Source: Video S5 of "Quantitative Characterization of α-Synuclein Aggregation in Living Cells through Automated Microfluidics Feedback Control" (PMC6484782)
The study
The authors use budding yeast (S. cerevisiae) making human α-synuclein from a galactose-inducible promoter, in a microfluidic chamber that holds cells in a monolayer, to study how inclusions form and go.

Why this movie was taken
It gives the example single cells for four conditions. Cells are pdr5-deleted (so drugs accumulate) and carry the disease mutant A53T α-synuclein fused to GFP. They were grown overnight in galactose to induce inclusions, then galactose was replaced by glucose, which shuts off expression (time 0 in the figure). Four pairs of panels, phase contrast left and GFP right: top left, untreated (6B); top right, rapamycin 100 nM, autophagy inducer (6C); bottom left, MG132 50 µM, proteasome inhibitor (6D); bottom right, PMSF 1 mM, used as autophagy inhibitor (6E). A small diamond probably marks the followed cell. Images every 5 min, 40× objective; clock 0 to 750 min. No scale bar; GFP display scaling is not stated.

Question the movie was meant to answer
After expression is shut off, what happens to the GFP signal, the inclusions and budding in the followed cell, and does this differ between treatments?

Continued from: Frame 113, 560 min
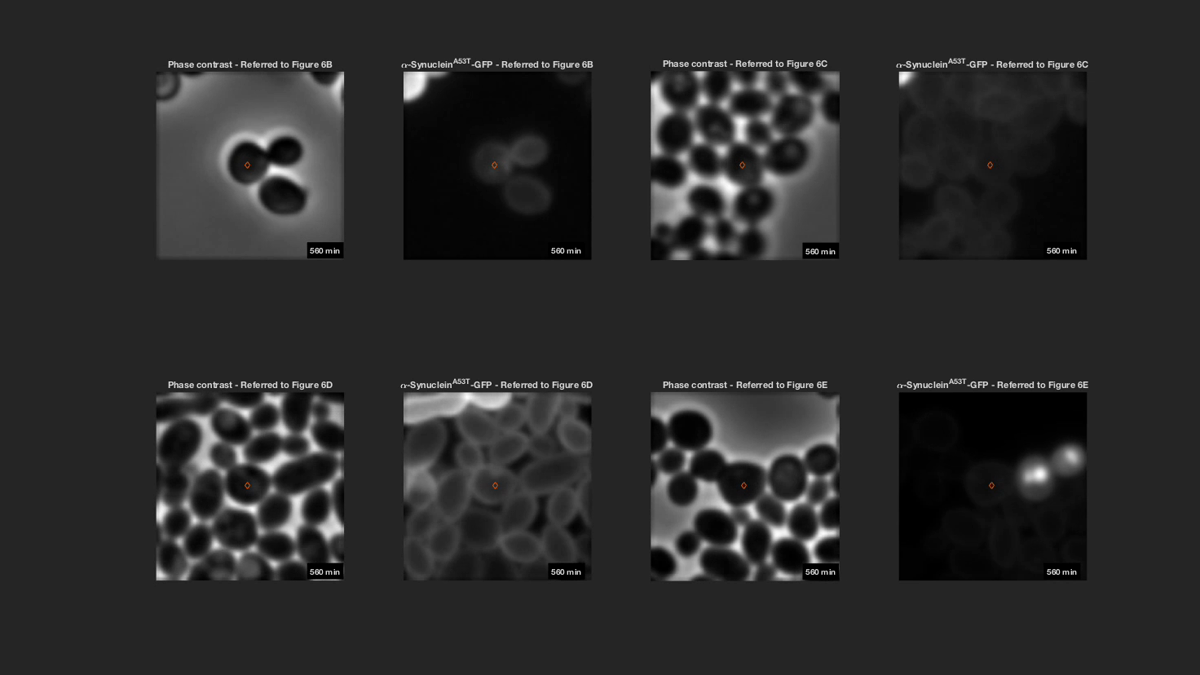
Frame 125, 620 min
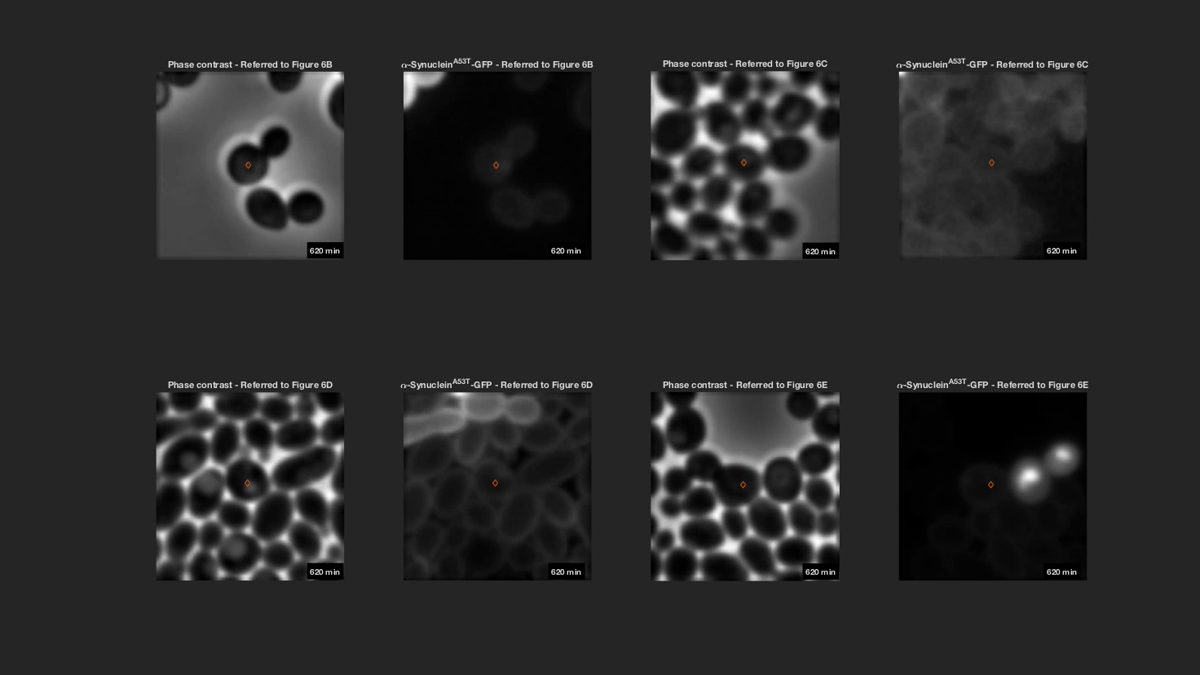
The untreated lineage keeps dividing and exporting what little α-synuclein remains, while the mother holds on to a focus. The lower relative's tiny bud at 560 min grows into a large round daughter by 620 min. The followed mother starts another bud at about 585 min, roughly 80-85 min after her last, and her previous daughter is gone by 620 min, probably released and washed away. With that crowding cleared, a compact focus is plain inside the mother at 620 min, though the whole lineage is dim. Her daughters show none, which fits retention of inclusion material by the mother.

In MG132, the followed cell and several neighbours develop clear phase-pale bodies, probably enlarged vacuoles, although focus could contribute. α-Synuclein stays in faint rims, with no bright accumulation in those bodies; that gives no evidence of stalled vacuolar delivery, but GFP fluorescence can be weakened by acidity. Brighter cells packed along one edge show that inheritance or starting load still varies.

The rapamycin cells look brighter only because display scaling has probably changed. With PMSF, the larger bright neighbour's paired foci merge into one by about 590 min. Both neighbours stay bright with little growth, while the crowded, nearly dark relatives show that lasting retention is not a uniform drug response.

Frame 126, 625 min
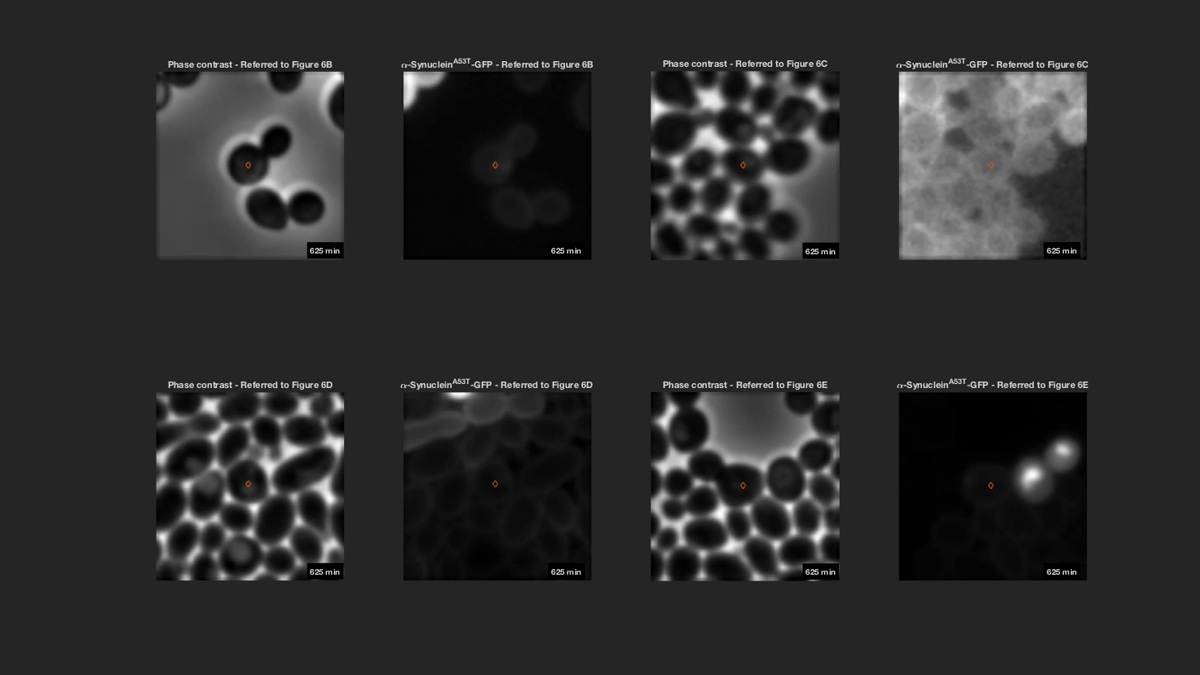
The rapamycin-treated cells do not regain α-synuclein here. Their signal jumps severalfold in five minutes, but the cell-free space beside them brightens too, just as a very bright object at the edge of the field disappears, so the display has almost certainly rescaled. Glucose should still be repressing the promoter, and GFP synthesis and maturation could not plausibly lift every cell together this fast.

The stretched contrast is still useful: the followed cell and its relatives hold a weak, nearly even signal with faint rims in places and no clear inclusions. This fits a small soluble and membrane-bound remnant after repeated division, though autofluorescence may now contribute much of it.

The group-wide dimming in MG132 is probably rescaling in the other direction, not sudden proteolysis. The untreated mother and bud are essentially unchanged, and the two bright PMSF neighbours keep their foci beside nearly dark relatives.

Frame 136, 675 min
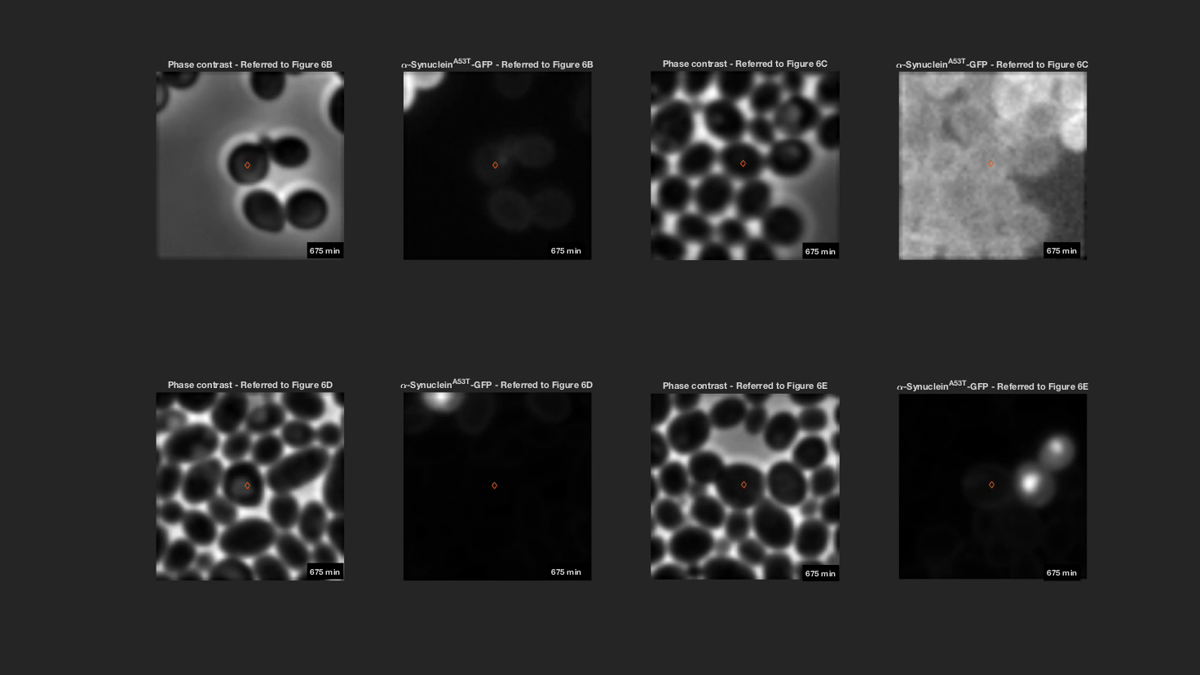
The treated and untreated lineages go on dividing with almost no soluble α-synuclein left, so little clearance remains to see. The untreated mother still holds a compact focus, close to twice the rest of the cell, which shifts within her over this interval and so behaves like a mobile body rather than a neck structure. Her bud grows to nearly her own size without a focus, and a tiny bump at their junction by 675 min may be her next bud, about 90 min after the last. The lower daughter also fills out.

In MG132, the followed cell's phase-pale body becomes more distinct from about 650 min, probably an enlarging vacuole, though focus could contribute. Similar bodies in a rapamycin-treated cell mean it need not reflect proteasome inhibition. The group's near-blackout at 675 min accompanies a very bright cell entering the field, so it is probably display rescaling rather than degradation.

With PMSF, dividing, nearly dark cells crowd into the open space. The two bright neighbours keep their foci without obvious buds, so retention still tracks poor division. Rapamycin-treated cells keep a weak, even signal without inclusions.

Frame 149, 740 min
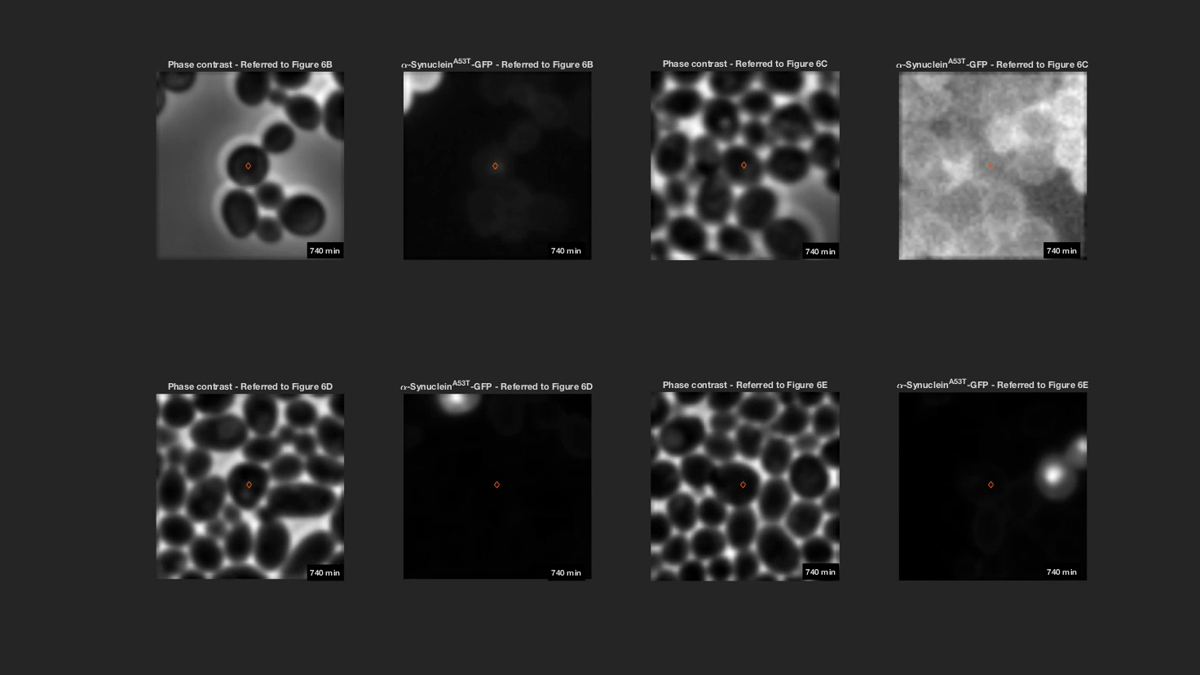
The untreated lineage is still cycling, and division is now splitting an almost exhausted soluble α-synuclein stock. The bump at the mother's junction proves to be her next bud: it grows steadily from 675 min and displaces the previous daughter outward. The mother's focus moves from the bud side to near her centre by about 710 min and stays there, so it is not passed to this bud. The lower pair, unbudded at 720 min, carries two small buds by 740 min, probably one from each cell, so sisters still bud nearly together. These relatives stay dim, without foci.

In MG132, the followed cell's phase-pale body shrinks and breaks up. Vacuole fragmentation is possible, but so is a focal shift, and this weakens my reading of a steadily enlarging vacuole. A very bright cell with a compact focus moves in and out along the edge, so lasting retention is not unique to PMSF, as I implied earlier.

With PMSF, dividing, nearly dark cells fill the open space by about 695 min and push the two bright neighbours outward. The nearer one keeps its focus and shows no clear bud. Rapamycin-treated cells remain weak and inclusion-free; a brighter patch beside the followed cell may be overlapping cells.

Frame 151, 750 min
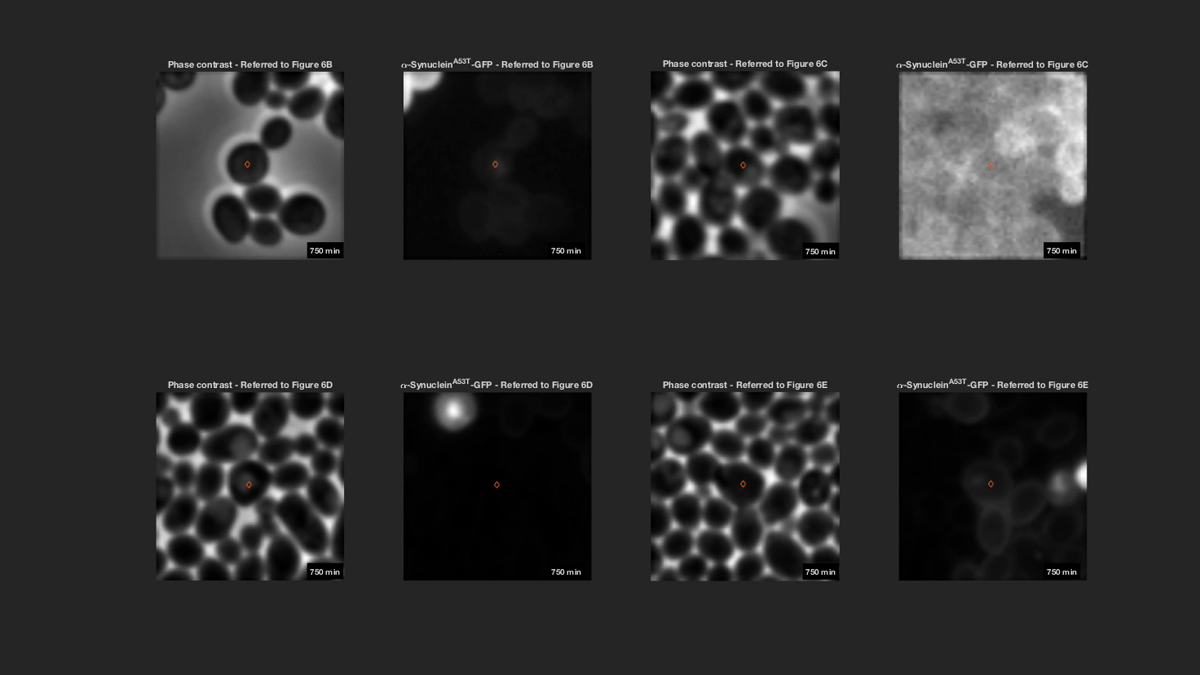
One of the two PMSF neighbours that had held bright inclusions loses most of its α-synuclein within five minutes. By 745 min its compact focus has given way to weak puncta, its outline has shrunk and its interior turns mottled in phase. Its brightness relative to the followed cell falls about sevenfold, so the loss is real if this is the same cell, even though the relatives look brighter, probably through rescaling. Gradual proteolysis or dilution is too slow; rupture or death of an already unhealthy cell fits better, though crowding could have shifted it in focus or swapped it. The stretched contrast shows the dividing relatives keeping faint α-synuclein rims. The followed cell also has a weak elongated patch, either an inclusion remnant or overlap with a neighbour, so it may not be fully cleared.

The untreated lower pair's buds enlarge quickly and stay dim, so this lineage is still cycling, while the followed mother ends with her focus near the cell centre. In MG132, the bright cell with its focus is now wholly in view, while the followed cell stays near black. Its phase-pale body reappears and so does one in a neighbour, favouring fluctuating vacuoles or focus over lasting fragmentation. Rapamycin-treated cells fill more of the gap, near background.

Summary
Galactose loaded these yeast cells with A53T α-synuclein-GFP as soluble, membrane-bound and inclusion pools. Once glucose repressed synthesis, growth and division diluted the stock, while inclusions dispersed, fused or were cleared. Mothers kept most foci and buds received mainly diffuse protein.

The followed rapamycin cell lost its distinct focus by about 105 min. The untreated cell lost its sharp foci by about 210 min, but a dim local focus returned from about 480-500 min and stayed in the mother to the end. The MG132 cell's main focus faded by about 300-305 min, with faint puncta seen to past 500 min. The PMSF cell kept clear foci to about 400 min, mostly lost them by 450 min, and its last puncta nearly vanished by about 515 min.

Budding continued throughout untreated, rapamycin and MG132, and resumed with PMSF by about 245 min after a delay. The untreated mother's buds came about 75-95 min apart, except for one gap of about 150 min (270 to 420 min). By 560 min the followed lineages were mostly thinning a faint remnant, whereas two poorly growing PMSF neighbours stayed bright for hours longer.

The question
The movie answers this partly. In all four followed cells GFP falls, the original bright inclusions are lost and budding continues or resumes. Foci last longest with PMSF: at 270 min the untreated and rapamycin cells lack them, MG132 keeps one main and one small focus, and PMSF several. That order fits other yeast work, in which vacuolar proteolysis contributes most to clearance and MG132 does not prevent it (PMC4496687), but does not prove it. Clearance is not shown to be complete: the untreated mother ends with a focus. Starting loads differ, there is one followed cell per condition, PMSF also delayed growth, and drug activity is not shown. Changing display scale (rapamycin, 625 min; MG132 and PMSF, 750 min) prevents brightness comparison, and dilution cannot be separated from degradation by eye.

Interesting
1. Retention tracks poor division. Under the same PMSF exposure, two barely growing neighbours keep foci for over 700 min while dividing relatives are nearly dark; one then shrinks and loses its signal by 745 min. Division may drive loss, or inclusions may accompany sickness. The association is clear in these few cells, the cause unknown. Arresting the cell cycle with a viability dye, without PMSF, would test this.

2. A focus returns in the untreated mother after nearly 300 min of uniform signal, while her daughters show none. It may be residual inclusion material coming together or into focus, or another fluorescent body. I am confident it is there, not of its nature. Retention is not absolute: one MG132 bud carried a weak focus at about 40-150 min. Fast z-stacks with photoconvertible α-synuclein and a vacuole marker would help.

3. Related cells bud nearly together (untreated, about 430 and 740 min), although daughters usually have a longer G1. Large buds may already exceed the size threshold. Confidence is moderate, since lineage and separation are uncertain. A bud-neck marker, cell-volume measurements and a Whi5 reporter would test it.

